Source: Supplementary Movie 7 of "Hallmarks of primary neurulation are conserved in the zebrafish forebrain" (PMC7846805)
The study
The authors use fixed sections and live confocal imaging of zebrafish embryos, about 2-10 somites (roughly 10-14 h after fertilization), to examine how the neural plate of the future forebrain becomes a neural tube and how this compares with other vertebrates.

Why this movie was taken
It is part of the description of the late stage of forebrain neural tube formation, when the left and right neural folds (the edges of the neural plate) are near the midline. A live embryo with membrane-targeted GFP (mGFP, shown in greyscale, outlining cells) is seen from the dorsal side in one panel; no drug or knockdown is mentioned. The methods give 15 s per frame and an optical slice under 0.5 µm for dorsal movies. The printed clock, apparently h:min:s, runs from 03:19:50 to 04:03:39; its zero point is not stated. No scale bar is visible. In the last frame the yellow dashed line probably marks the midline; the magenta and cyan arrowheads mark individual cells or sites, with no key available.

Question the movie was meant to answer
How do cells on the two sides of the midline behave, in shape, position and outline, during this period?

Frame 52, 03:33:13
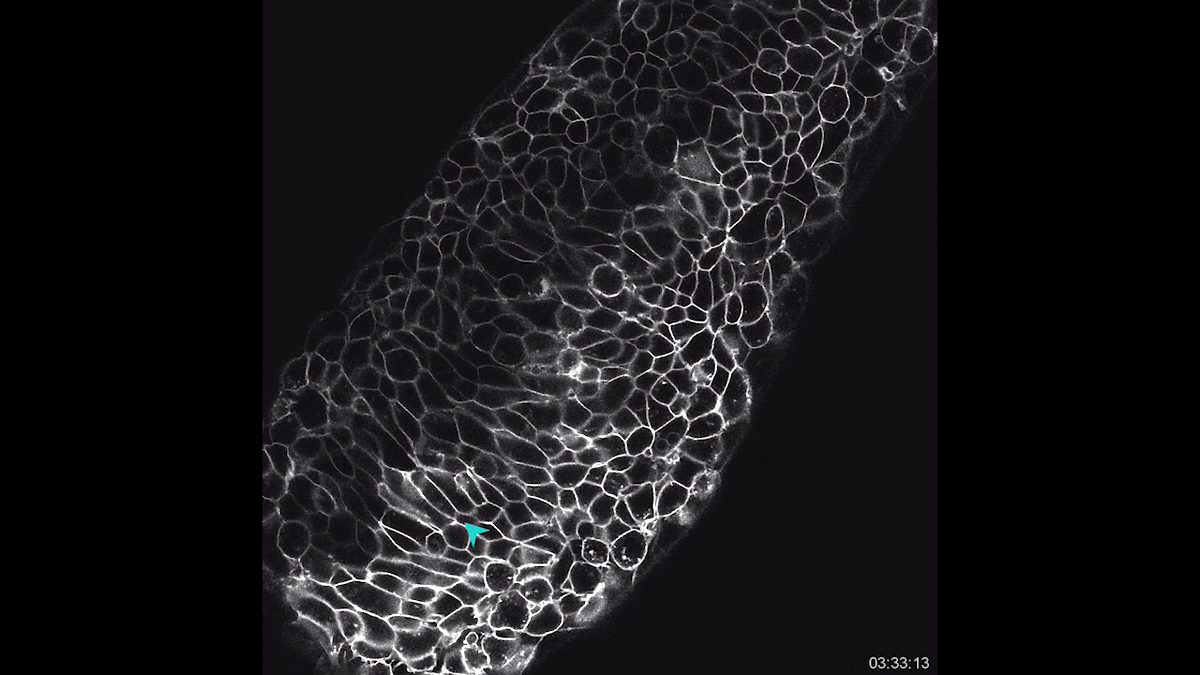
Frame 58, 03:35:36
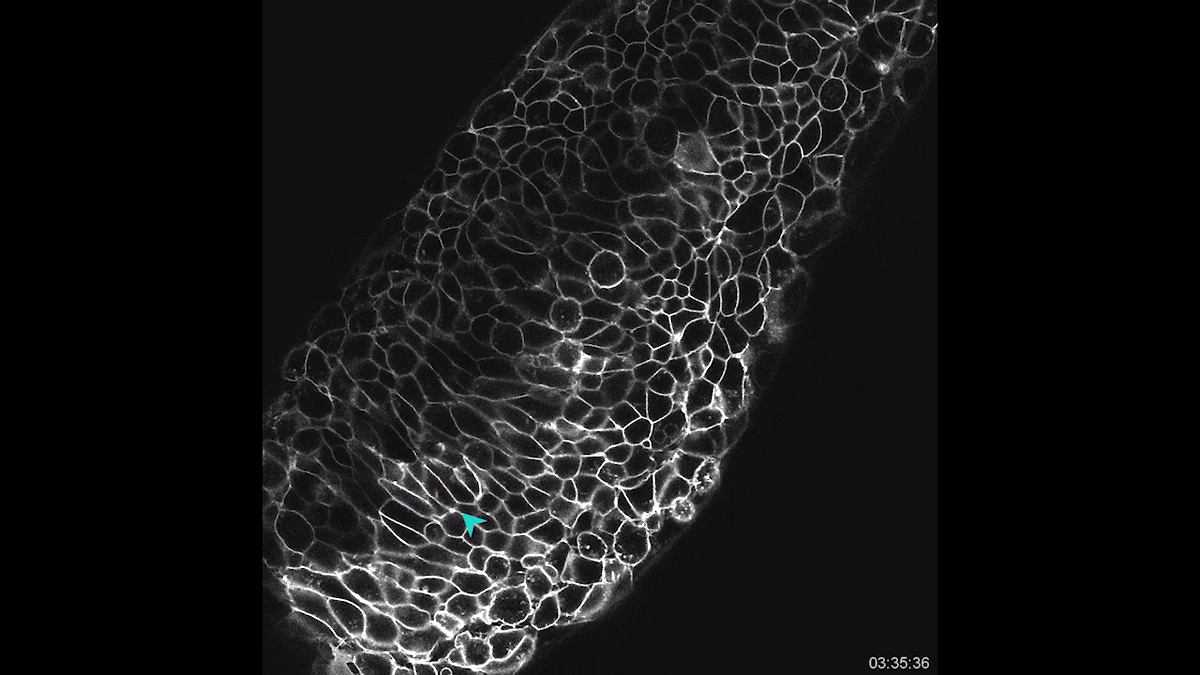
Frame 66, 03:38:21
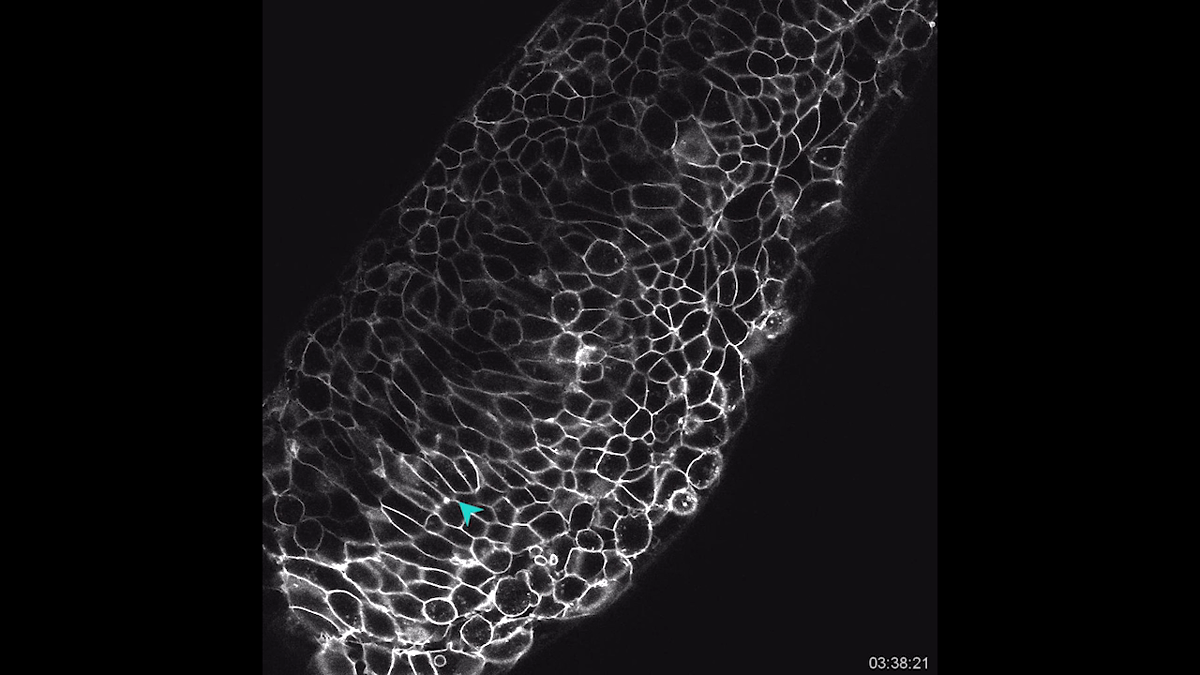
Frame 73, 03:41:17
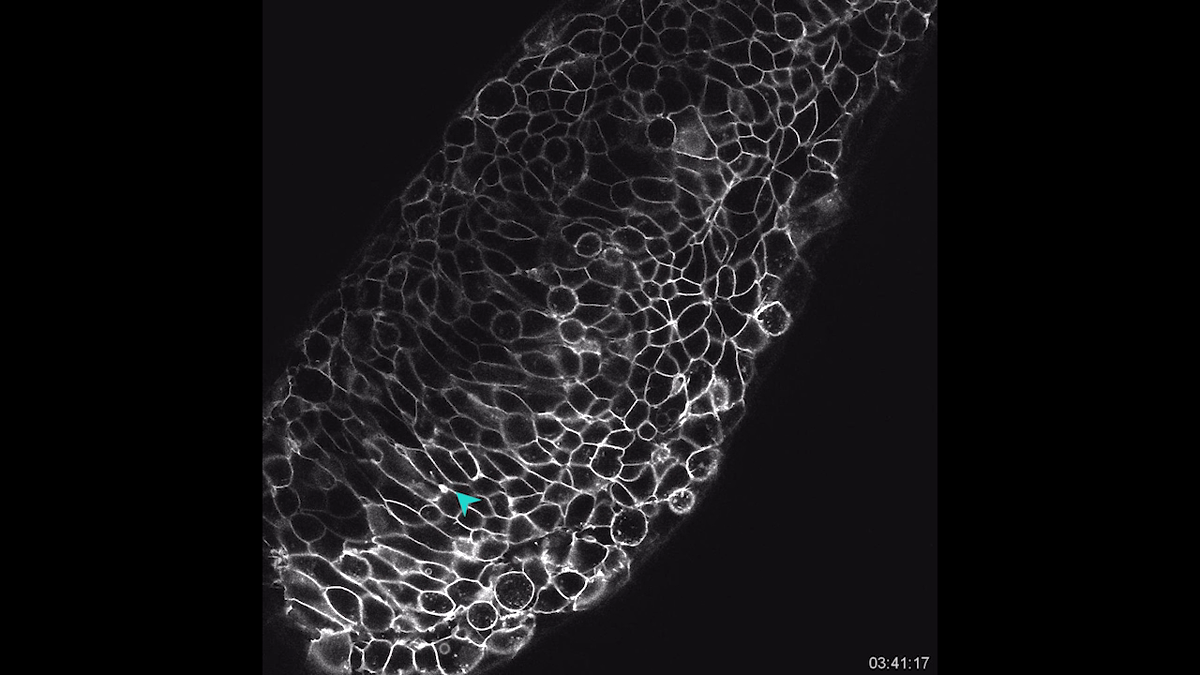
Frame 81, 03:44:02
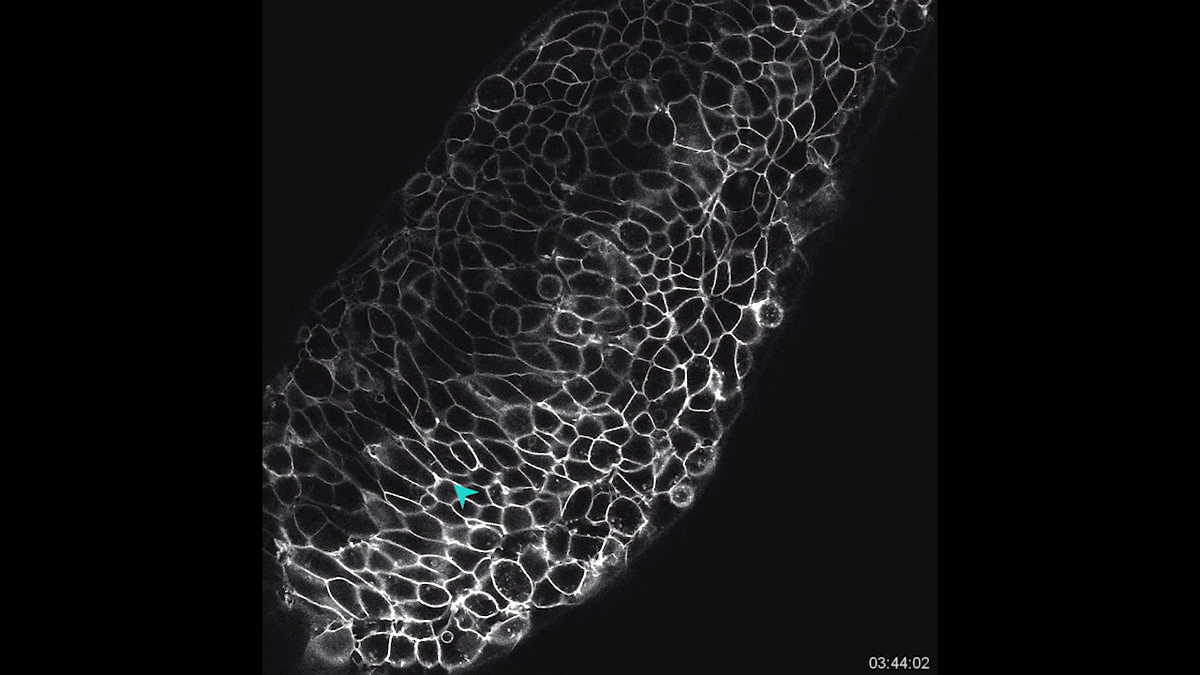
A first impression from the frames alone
Neural cells of the two sides slot past each other at the midline while their lateral ends keep their spacing. Seen: the facing medial tips barely overlap at frame 52, overlap by about a third of a spindle at frame 109 and by more than half from about frame 131. The two lateral ends, marked by arrowheads from frame 97, keep nearly constant spacing, and the flanks close by only a few percent. In the last frame tips lie on both sides of the drawn midline. Inference: the two sides may join by medial ends lengthening or crawling between opposite cells, like two combs, more than by edge-to-edge abutment or a push from the flanks. This is probably the behaviour the authors marked. A changing cut through slanted cells could exaggerate the overlap.

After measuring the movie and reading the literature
Left and right brain cells interlock at midline
In one zebrafish embryo, one marked pair of cells from opposite sides of the forming forebrain goes from meeting roughly end to end to lying partly side by side, as the authors themselves report, although a slanted cell contact in this thin optical slice may exaggerate the change.

The claim cannot be fully tested here: it needs 3D stacks and separate left and right labels, and this is one colour in one thin plane. In that plane, 1 of 2 facing contacts followed in 1 embryo slots together.

As the zebrafish forebrain closes, elongated cells of the left and right neural folds meet at the midline. The first reader saw two marked cells go from tip-to-tip to side-by-side while their outer ends kept their distance, and inferred comb-like joining.

The slotting is visible. In crops stabilised on the cyan arrowhead, the marked contact is blunt at frames 50-53, oblique by 73-95, and a long shallow seam by 131-147. Hand-read overlap is about 0, then 15-20, then 40 px, or half of the cyan cell. Interior segmentation agrees up to about frame 109 (about -25 to +9 px), but then swings between -10 and +20, so the later growth rests mainly on hand reading. The upper bright neighbour advanced with a blunt end instead.

The fixed outer ends are less secure. The arrowheads stay 116-119 px apart from frame 108, but are drawn by hand. The cyan cell's outer junction moves about 8 px inward relative to its arrowhead, and the dim cell's outer limit varies in earlier frames. The drawn midline shifts relative to the arrowhead, from about 72 to 44 px. Optic flow suggested about 13 px of flank approach but missed a hand mark by 11 px.

Depth is the main rival. The early tip zone is up to 2.5 times brighter than mid-cell, as an obliquely cut membrane would be. The ratio falls unevenly to about 1, partly because the tip moves past the measured zone. Some overlap may have existed earlier above or below the slice.

The best explanation is the authors' own. The legend says these cyan and magenta cells extend filopodia and transiently interdigitate across the midline. The text reports hyper-extended cell bodies, later retraction, and a contrast with adhesion by lateral surfaces; Fig. 8b shows stills; the review reply adds elongation. The nearest independent work found over half of cell tips past the midline at 5 somites and no long crossing protrusions at 14 (PMC5994761). Crawling, filopodia or force as the cause was not tested here.

What is left as new is rough numbers for one pair. A hint that the tips advance in turn is weakened by the segmentation. Two other movies opened show earlier stages and cannot test any of this.

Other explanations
(a) Slanted contact or focus change: about 50% that it inflates the overlap change materially, about 15% that it explains nearly all. For: bright haze at the early contact, slice under 0.5 um. Against: hand-read tips keep separating at f109-137 when haze is lower, though segmentation does not firmly confirm that. (b) Whole-cell displacement: about 30% as a major part. For: lateral junction moves ~8 px medially; flow tracers move ~59 px on the bright flank against ~45 on the dim flank, ~13 px net approach. Against: the flow missed the hand arrow by ~11 px, and 8-13 px is less than the hand-read ~40 px. (c) Flank convergence alone: about 10%; arrow spacing falls 2% after f108, but no valid measure exists before. (d) Midline-crossing division in this pair: about 3%; neither marked cell divided in the frames viewed, though a rounded neighbour lies beside the dim cell. (e) Blunt contact displaced without slotting: fits the other contact followed, 1 of 2 (tip ~88 at f50 to ~105-110 at f137-147, blunt at f117-125).

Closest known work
Nearest: PMC7846805 (source, opened): same cells and same interpretation; what is left is only rough tip and arrow-spacing numbers for one pair. PMC5994761 (opened): electron microscopy at 5 somites, apical ends of over 50% of cells (42 cells, two embryos) protrude into the opposing half far beyond the midline, none at 14 somites (67 cells); same arrangement and later loss, but fixed tissue and no time course. PMC2791883 (review, opened): many processes and cell bodies lie across the midline in keel and rod. PMC3623869 (opened): names interdigitation across the midline as a normal step and suggests it strengthens left-right fusion. PMC3898423 (opened): left-right Kaede labelling shows mixing in telencephalon, read as crossing divisions. PMC10659374 (opened): cites contralateral filopodia. PMC12509490 (opened): no matching passage found.

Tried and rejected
Watershed of the two cells leaked or fragmented. Dense optical flow missed the hand arrow by ~11 px, so flank convergence is not settled. Threshold segmentation is usable to about f110 and unstable later. Arrowheads as strict lateral-end markers and the drawn midline as a material reference were rejected. A staggered advance of the tips was weakened by the segmentation. First script failed on an import. Searches gave no closer paper than those listed.

